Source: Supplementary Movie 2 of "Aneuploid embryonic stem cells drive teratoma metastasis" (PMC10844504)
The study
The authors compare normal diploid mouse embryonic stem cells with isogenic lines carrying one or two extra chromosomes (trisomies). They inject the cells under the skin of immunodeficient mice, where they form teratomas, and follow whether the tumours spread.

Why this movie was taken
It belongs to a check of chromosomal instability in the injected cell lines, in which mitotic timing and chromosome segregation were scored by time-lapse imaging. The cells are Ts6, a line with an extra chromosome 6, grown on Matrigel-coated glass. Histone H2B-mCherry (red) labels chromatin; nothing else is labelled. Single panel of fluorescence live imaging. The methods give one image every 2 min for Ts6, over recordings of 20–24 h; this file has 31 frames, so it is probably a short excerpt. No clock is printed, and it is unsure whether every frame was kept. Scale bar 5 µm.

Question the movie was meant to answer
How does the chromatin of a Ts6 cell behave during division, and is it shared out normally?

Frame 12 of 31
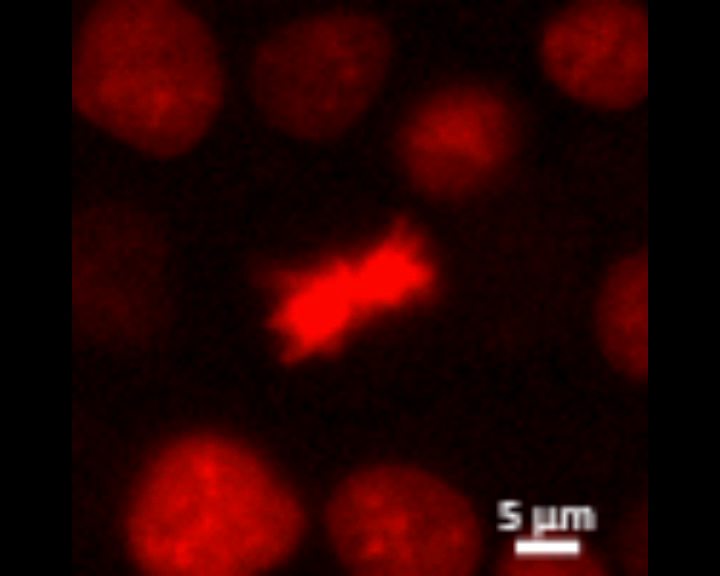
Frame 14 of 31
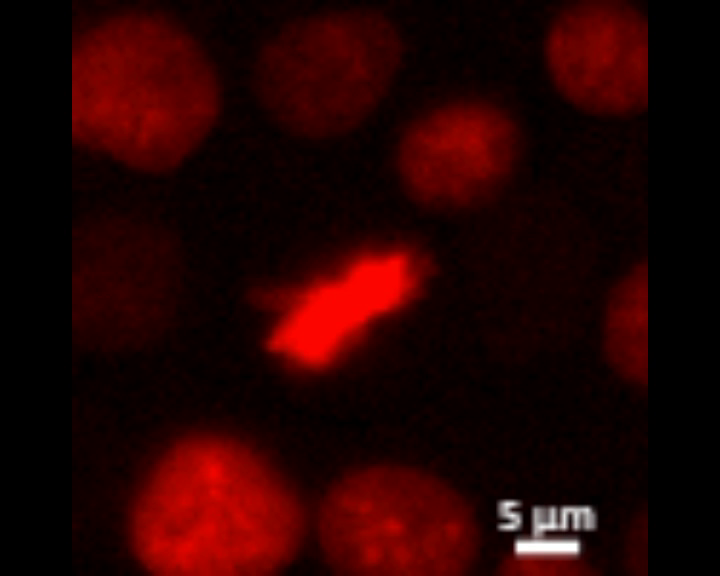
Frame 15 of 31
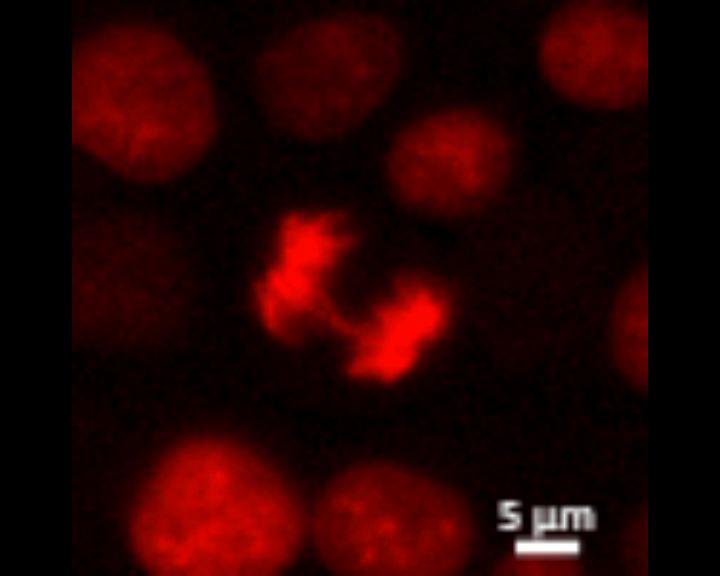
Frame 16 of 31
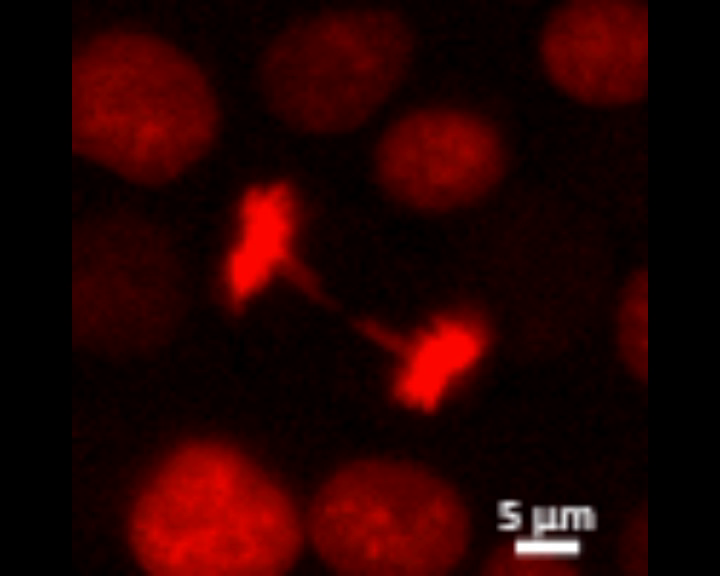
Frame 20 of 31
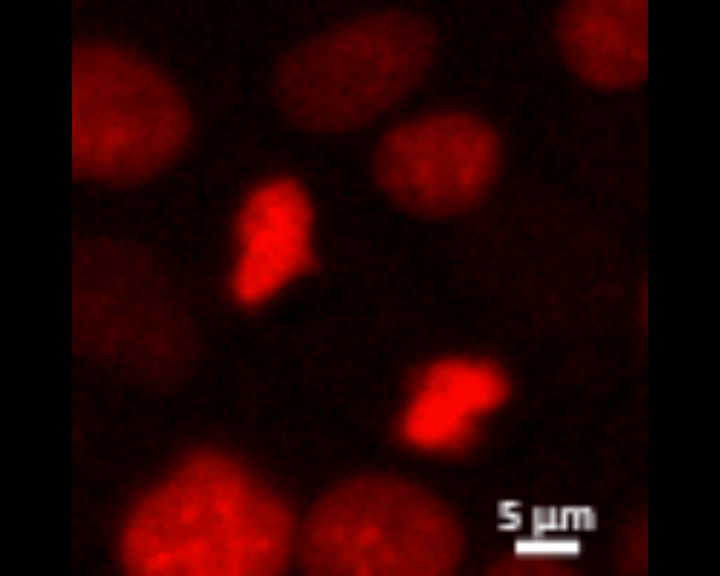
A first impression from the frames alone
The anaphase thread parts near its middle into two aligned strands, which then retract differently in the two daughters. In frame 15 one thin H2B-mCherry thread joins the sets. In frame 16 it is two tapering strands pointing at each other across a short dark gap. In frame 17 the set nearer the bright lower neighbours keeps a clearly longer, slightly bent stub, while the other keeps only a short spike. Yet the longer stub has gone by about frame 19, and the short one lasts as a nub to about frame 20. The study's legend explains a chromosome bridge, but not the near-central gap or the uneven retraction. Sisters linked near the ends of equivalent arms would give a central break (inference). Uneven recoil could mean the DNA was cut off-centre, with a histone-poor stretch left on one side, or that one stub tilted out of focus. The gap may hide an ultrafine bridge still under tension.

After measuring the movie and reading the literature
A chromosome bridge parts midway and recoils
In one dividing mouse stem cell with an extra chromosome, a thin chromatin bridge fades and parts about halfway along, and its two ends are taken back into the daughter nuclei, one of them looking longer than the other for about two frames.

What cannot be tested comes first: this is one bridge in one cell, in one plane, with one label. Nothing here shows what joined the arms, or whether DNA was cut or unlinked.

What is seen is clear. As the chromosome sets of this Ts6 cell separate (9.7 µm apart in frame 15), one thin H2B-positive thread joins them. One frame later, at 16.6 µm, it is two strands nearly on one line, each fading and narrowing towards a dark gap. The darkest point lies 51.5% of the way between the sets. At threshold 40 the strands reach 3.8 and 3.9 µm past the rim, but at higher thresholds the left is shorter (2.9 against 3.6 µm), so they are only roughly equal. By frame 17 no thread is found on the midzone axis.

Retraction then looks uneven. The right stub is 2.6 µm in frame 17 and 1.7 µm in frame 18; the left is 0.9 and 0.7 µm. In a normal Ts11 division the same measure gives 0.4-1.0 µm. So the right stub is real, and the left has already sunk into normal roughness by frame 17. From frame 19 both are normal. The claim that the shorter stub outlasts the longer one is not supported: its small excess in frame 19 is within the normal range. Tilt or focus may contribute: the left set is softer in frame 17, and its reach rises from frame 18 to 19.

The simplest reading is matching sister arms linked far from their centromeres, stretched, then released. That is inference. A fused chromosome that snapped remains possible, though many such bridges outlast anaphase. A histone-poor link across the gap is undecided: a weak on-axis signal remains, but blurred tips with or without a thread fit equally well.

The central break repeats in 0 of 2 other movies. The normal Ts11 division has no thread; a tripolar Ts8+15 division has one that leaves a detached fragment.

The paper names this bridge and plots bridges as a class; neither its text passages, Supplementary Fig. 8, nor Response figures 1, 2, 3 and 7 describe the gap or retraction. The nearest work opened covers bridge breakage and persistence in mammalian cells and arm recoil in yeast. What is new is one measured example of a known process. Fast z-stacks with PICH or BLM and a telomere marker, over many Ts6 and diploid bridges, would test the mechanism.

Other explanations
The rivals overlap and need not add up.
1. Fused sister or dicentric bridge that snapped. For: a sister fusion would also part centrally. Against: many such bridges outlast anaphase (about 40% at most break in vHMECs, fewer in PtK1 and HeLa), but a minority do break, so one cell cannot exclude it. About 20%.
2. Histone-poor DNA still joins the tips in frame 16. For: residual on-axis signal (z 2.6-3.8; 94 against null maximum 54) and taper. Against: blurred tips alone fit as well. Undecided, about 35%; compatible with the main explanation.
3. Two unlinked long arms that happen to line up. For: arms project from normal sets too. Against: thread in frame 15; tapering collinear tips; normal arms reach only 0.4-1.0 µm past the rim at this stage against 3.8-3.9. About 10%.
4. Off-centre cut with a histone-poor stretch on one side. For: left strand dimmer and shorter at thresholds 50-60. Against: darkest point 51.5%. About 10%.
5. Left stub tilted or out of focus, making the recoil look uneven. For: softer left edge in frame 17; left reach rises from frame 18 to 19. Against: edge sharp in frame 18 with the stub still short. As at least a partial cause, about 45%.
6. Lagging chromosome or fragment. Against: no separate body between the sets. About 3%.

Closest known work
Nearest opened: PMC4718638 (keyword passages), mammalian chromosome bridges in anaphase; a minority break, the rest persist, and kinetochore fibres of bridge chromosomes shorten little or lengthen. Same: bridge fate. Differs: mostly fixed cells, other cell types, fused or damaged chromosomes; no stub retraction in the passages read.
PMC2938479 (passages): budding yeast arms stretch and recoil from centromere to telomere, with condensin. Same: stretch then recoil. Differs: yeast, fluorescent loci, normal anaphase.
PMC6316547 (passages): review of bridges and ultrafine bridges.
PMC5813243 (passages): sister arms rupture while ultrafine DNA still tethers them, in 53BP1-depleted human cells. Differs: co-segregation, not recoil.
PMC10509460 (passages): dye and imaging light induce bridges in human cells; differs in label and cells.
Not opened, abstracts only: PMC9700735 (PICH remodels nucleosomes under tension); PMC10435969 and PMC8218814 (telomere tethers in crane-fly spermatocytes).
Left as new: only a live example in one Ts6 embryonic stem cell with the gap position and stub lengths measured.

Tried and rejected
A model test for a hidden thread in the gap could not decide. The idea that the Ts6 'normal' cell of Response figure 1 is this cell was rejected: shape, orientation and later frames differ. A morphological-opening measure was too insensitive to short stubs, so reach minus rim was used, with a normal division as null. The same null failed for one set of the bipolar division in movie 3, which merges with a neighbour (negative values), and is not used; its other set gave 0.3-0.5 µm at threshold 40. Total DNA in the two sets was not compared because they are saturated. Searches for live imaging of uneven stub retraction gave no direct match.

